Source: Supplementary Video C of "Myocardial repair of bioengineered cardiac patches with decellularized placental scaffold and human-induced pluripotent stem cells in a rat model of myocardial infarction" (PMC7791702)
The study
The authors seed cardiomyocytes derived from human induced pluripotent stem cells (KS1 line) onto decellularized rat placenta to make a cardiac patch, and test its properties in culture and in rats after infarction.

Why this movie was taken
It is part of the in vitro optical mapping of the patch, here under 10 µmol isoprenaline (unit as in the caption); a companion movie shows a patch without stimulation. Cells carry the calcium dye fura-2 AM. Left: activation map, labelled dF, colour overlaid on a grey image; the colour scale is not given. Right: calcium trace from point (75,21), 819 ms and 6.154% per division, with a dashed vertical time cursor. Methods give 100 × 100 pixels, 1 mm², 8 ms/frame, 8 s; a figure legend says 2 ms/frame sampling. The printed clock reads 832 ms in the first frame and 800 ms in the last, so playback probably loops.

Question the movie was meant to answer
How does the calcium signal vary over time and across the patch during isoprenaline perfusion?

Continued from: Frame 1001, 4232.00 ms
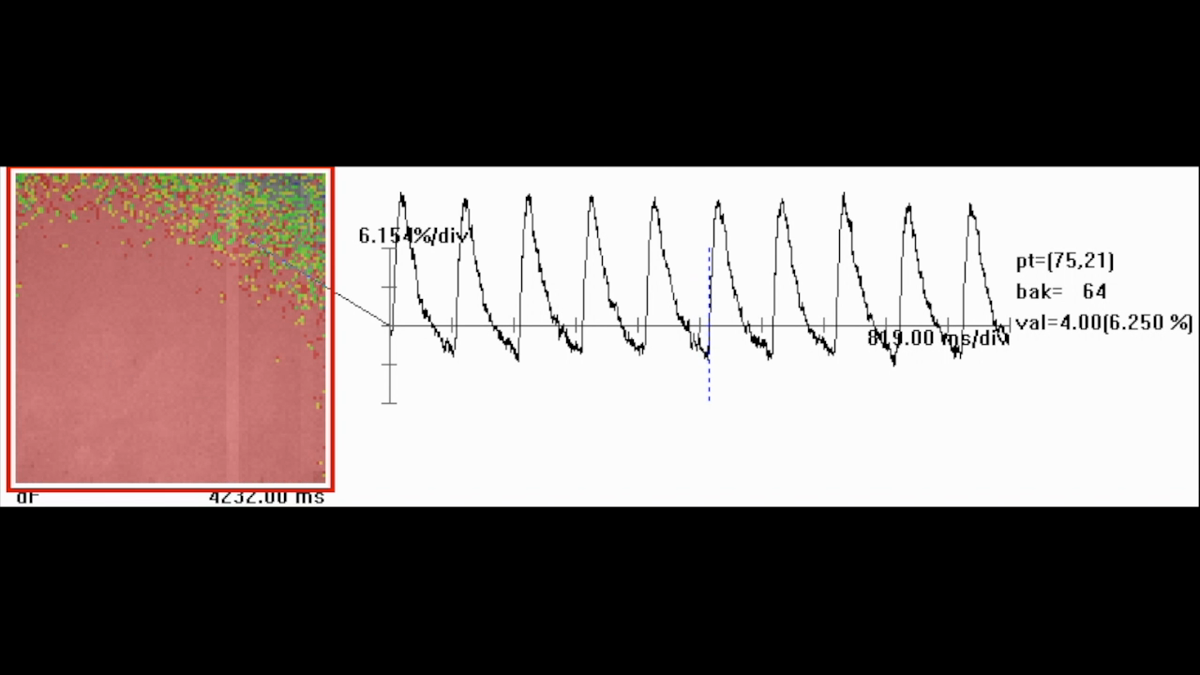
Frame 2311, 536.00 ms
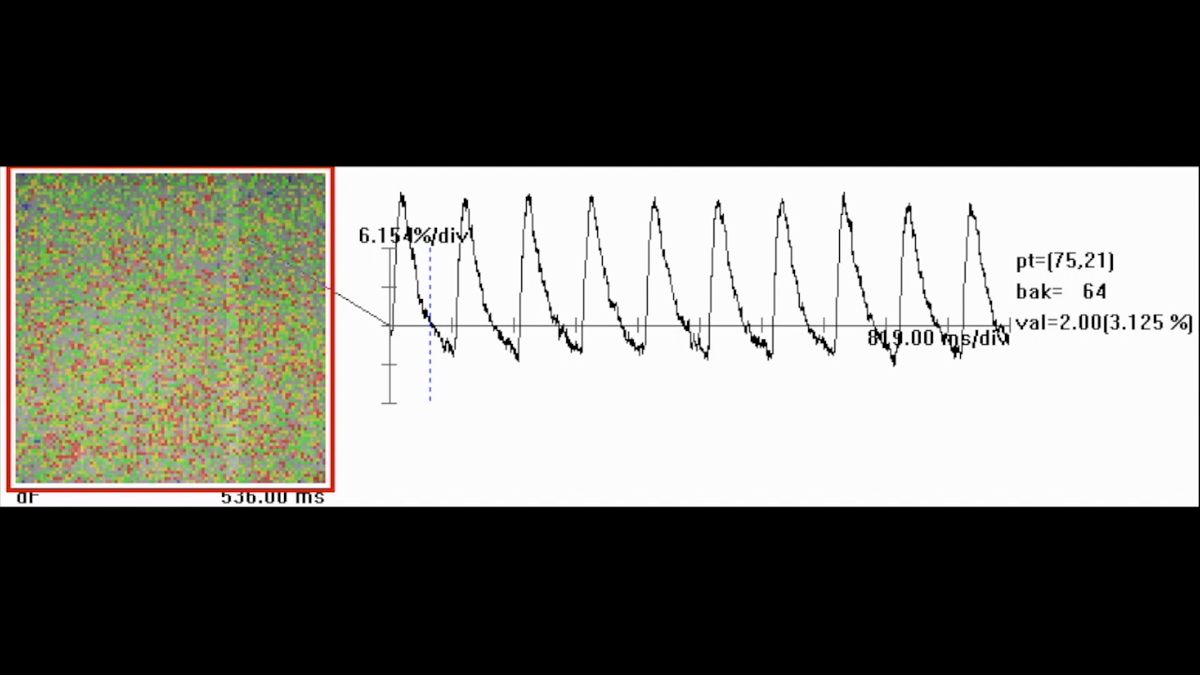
Playback has looped back to the start of the recording, so these cardiomyocytes are clearing calcium from the first recorded beat, before all those described so far; this does not continue beat six. At the sampled point, readings fall from 10.9% at 308 ms through 7.8% at 412 ms to 3.1% at 536 ms. The plotted decline is steep until roughly 420 ms, then slows, probably as SERCA and the sodium-calcium exchanger have less calcium to move.

Signal loss first bands the far edge, with sparser drop-outs on both flanks, then breaks up diffusely by 412 ms. By 536 ms, residual signal is densest in the lower tissue. The 308 ms pattern and level resemble those in beat five at 3656 ms, so regional recovery was already established when recording began. That fits a patch already in steady rhythm, with no sign of a developing isoprenaline response over these seconds.

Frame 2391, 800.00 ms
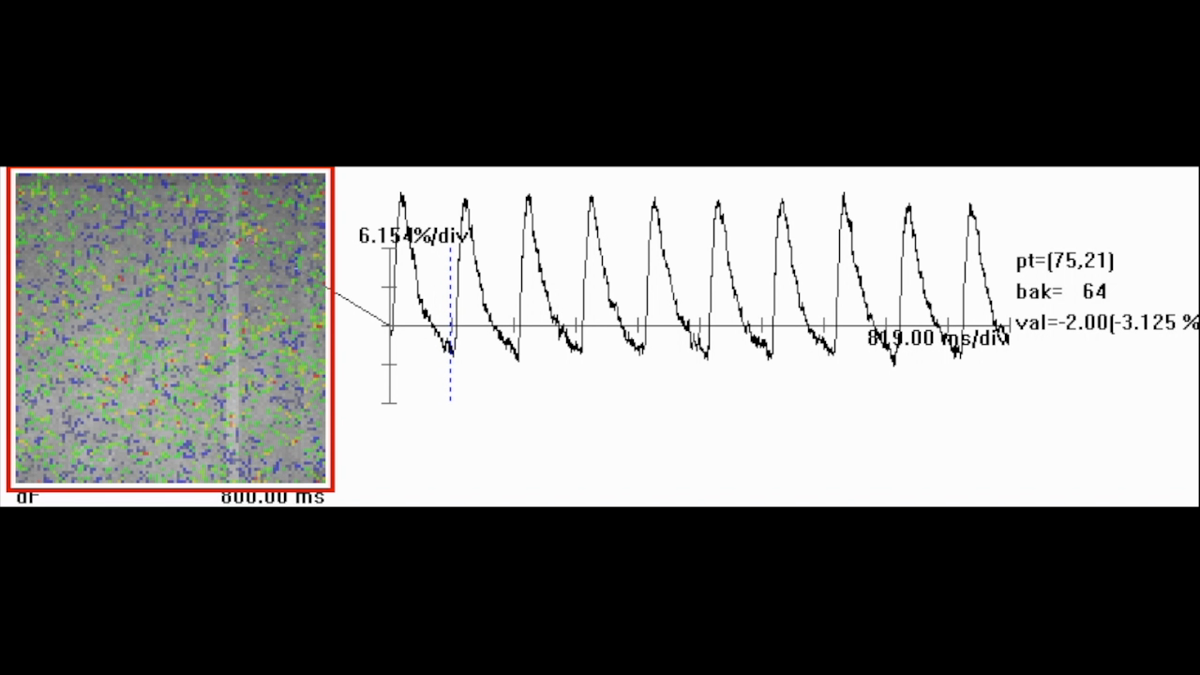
The cardiomyocytes finish the first recorded diastole, drawing calcium down to the trough from which beat two will start about 50 ms later. At the sampled point, the plotted trace slips roughly 4%, about a seventh of the transient, as SERCA and the exchanger probably remove the last of the released calcium. The −12.5% reading at 700 ms, flanked by 1.6% readings, is noise.

High dF values thin throughout by 656 ms, and low values spread from the far edge into central tissue by 800 ms. Some lie in short rows that shift between readings, so camera row noise may sharpen that edge pattern. A small group of cells between the center and far edge, toward the flank nearer the origin, keeps raised dF at 700 and 740 ms, then largely fades without spreading. The same spot stands out late in the other diastoles, so it probably holds calcium longer or gives a larger dF, rather than being chance noise. It triggers no beat.

The leading corner is still quiet, as expected before its 852 ms activity. From its first beat, the patch shows a steady, coordinated calcium cycle, much faster than the single transient of the companion unstimulated recording.

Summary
Human iPSC-derived cardiomyocytes on the placental matrix act as a coupled sheet. Excitation starting in or beyond one corner probably spreads through gap junctions, triggering L-type calcium entry and sarcoplasmic release. SERCA and the sodium-calcium exchanger presumably then restore diastolic calcium.

The plotted trace holds ten similar transients about 836 ms apart (roughly 72 per minute). The same corner led all ten beats, and matched front positions put their intervals within about 4 ms of each other. Each wave crossed most of the field in about 40 ms and filled it within roughly 100 ms. Sampled-point calcium rose from about −5% to 20% over some 120 ms, lost half its transient about 150–195 ms after the peak, then declined slowly until the next beat. Recovery was diffuse, beginning along the far edge, with both flanks next and the lower central tissue last. Playback looped to the first beat (536 ms), which cleared similarly. The kymograph, taken in the late-activated region, repeats this cycle; its one short interval is the loop join.

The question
The movie answers this. During isoprenaline perfusion, calcium cycles regularly and crosses the patch as an ordered wave, with fast release and slower clearance. Quiet diastole (832, 1664 ms), the advancing front (2556 ms) and uneven recovery (3656 ms) show this; the trace shows ten beats without alternans or dropped beats. The first-recorded and later beats look alike, so no drug response develops within these seconds.

The companion unstimulated recording shows one transient in about 8 s. It takes about 230 ms to peak, loses half its height about 270 ms later and settles on a flat baseline over the next 2 s. Its amplitude is similar, about 24% against 25% from trough to peak. Under isoprenaline beating is therefore far faster and each transient rises and falls sooner, as β-adrenergic drive would produce; in hiPSC cardiomyocytes β1 blockade almost abolishes the rate increase (PMC11190318). A higher rate can itself speed relaxation, the sampled points differ, and the same patch is not confirmed, so the drug's direct share is unproven. Conduction cannot be compared, because the unstimulated map jumps about 75 ms between updates. A saturating, unnormalised, unscaled map also prevents comparing calcium amplitude between regions, and absolute calcium is unknown.

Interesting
First, one corner leads every beat with very even timing, and the front moves at only about 20–25 mm/s along the diagonal if the field is 1 mm wide. The stable origin is clear; a local pacemaker and sparse or immature coupling are plausible, though external pacing would look equally regular and none is reported here. Wider-field voltage mapping, pacing from other sides, and connexin-43 and HCN4 staining would test this.

Second, the far edge activates late and loses signal first, and the two flanks recover within about 10 ms of each other although one fires earlier, so recovery follows place more than activation order. The pattern repeats, but I have low confidence in a true clearance difference, because dF is probably smaller in that dimmer tissue. Ratiometric fura-2 or ΔF/F maps of decay time, followed by staining for cell density and SERCA, would separate these.

Third, calcium keeps drifting down until the next upstroke, so beats probably begin before clearance is complete. The unstimulated transient supports this: some 700 ms after its peak, when the next isoprenaline beat would already be due, about a fifth of it remains. Confidence is moderate, because dye buffering or contraction could shape the tail. Slower and faster pacing, low-affinity dye, and blebbistatin with and without isoprenaline would test it.

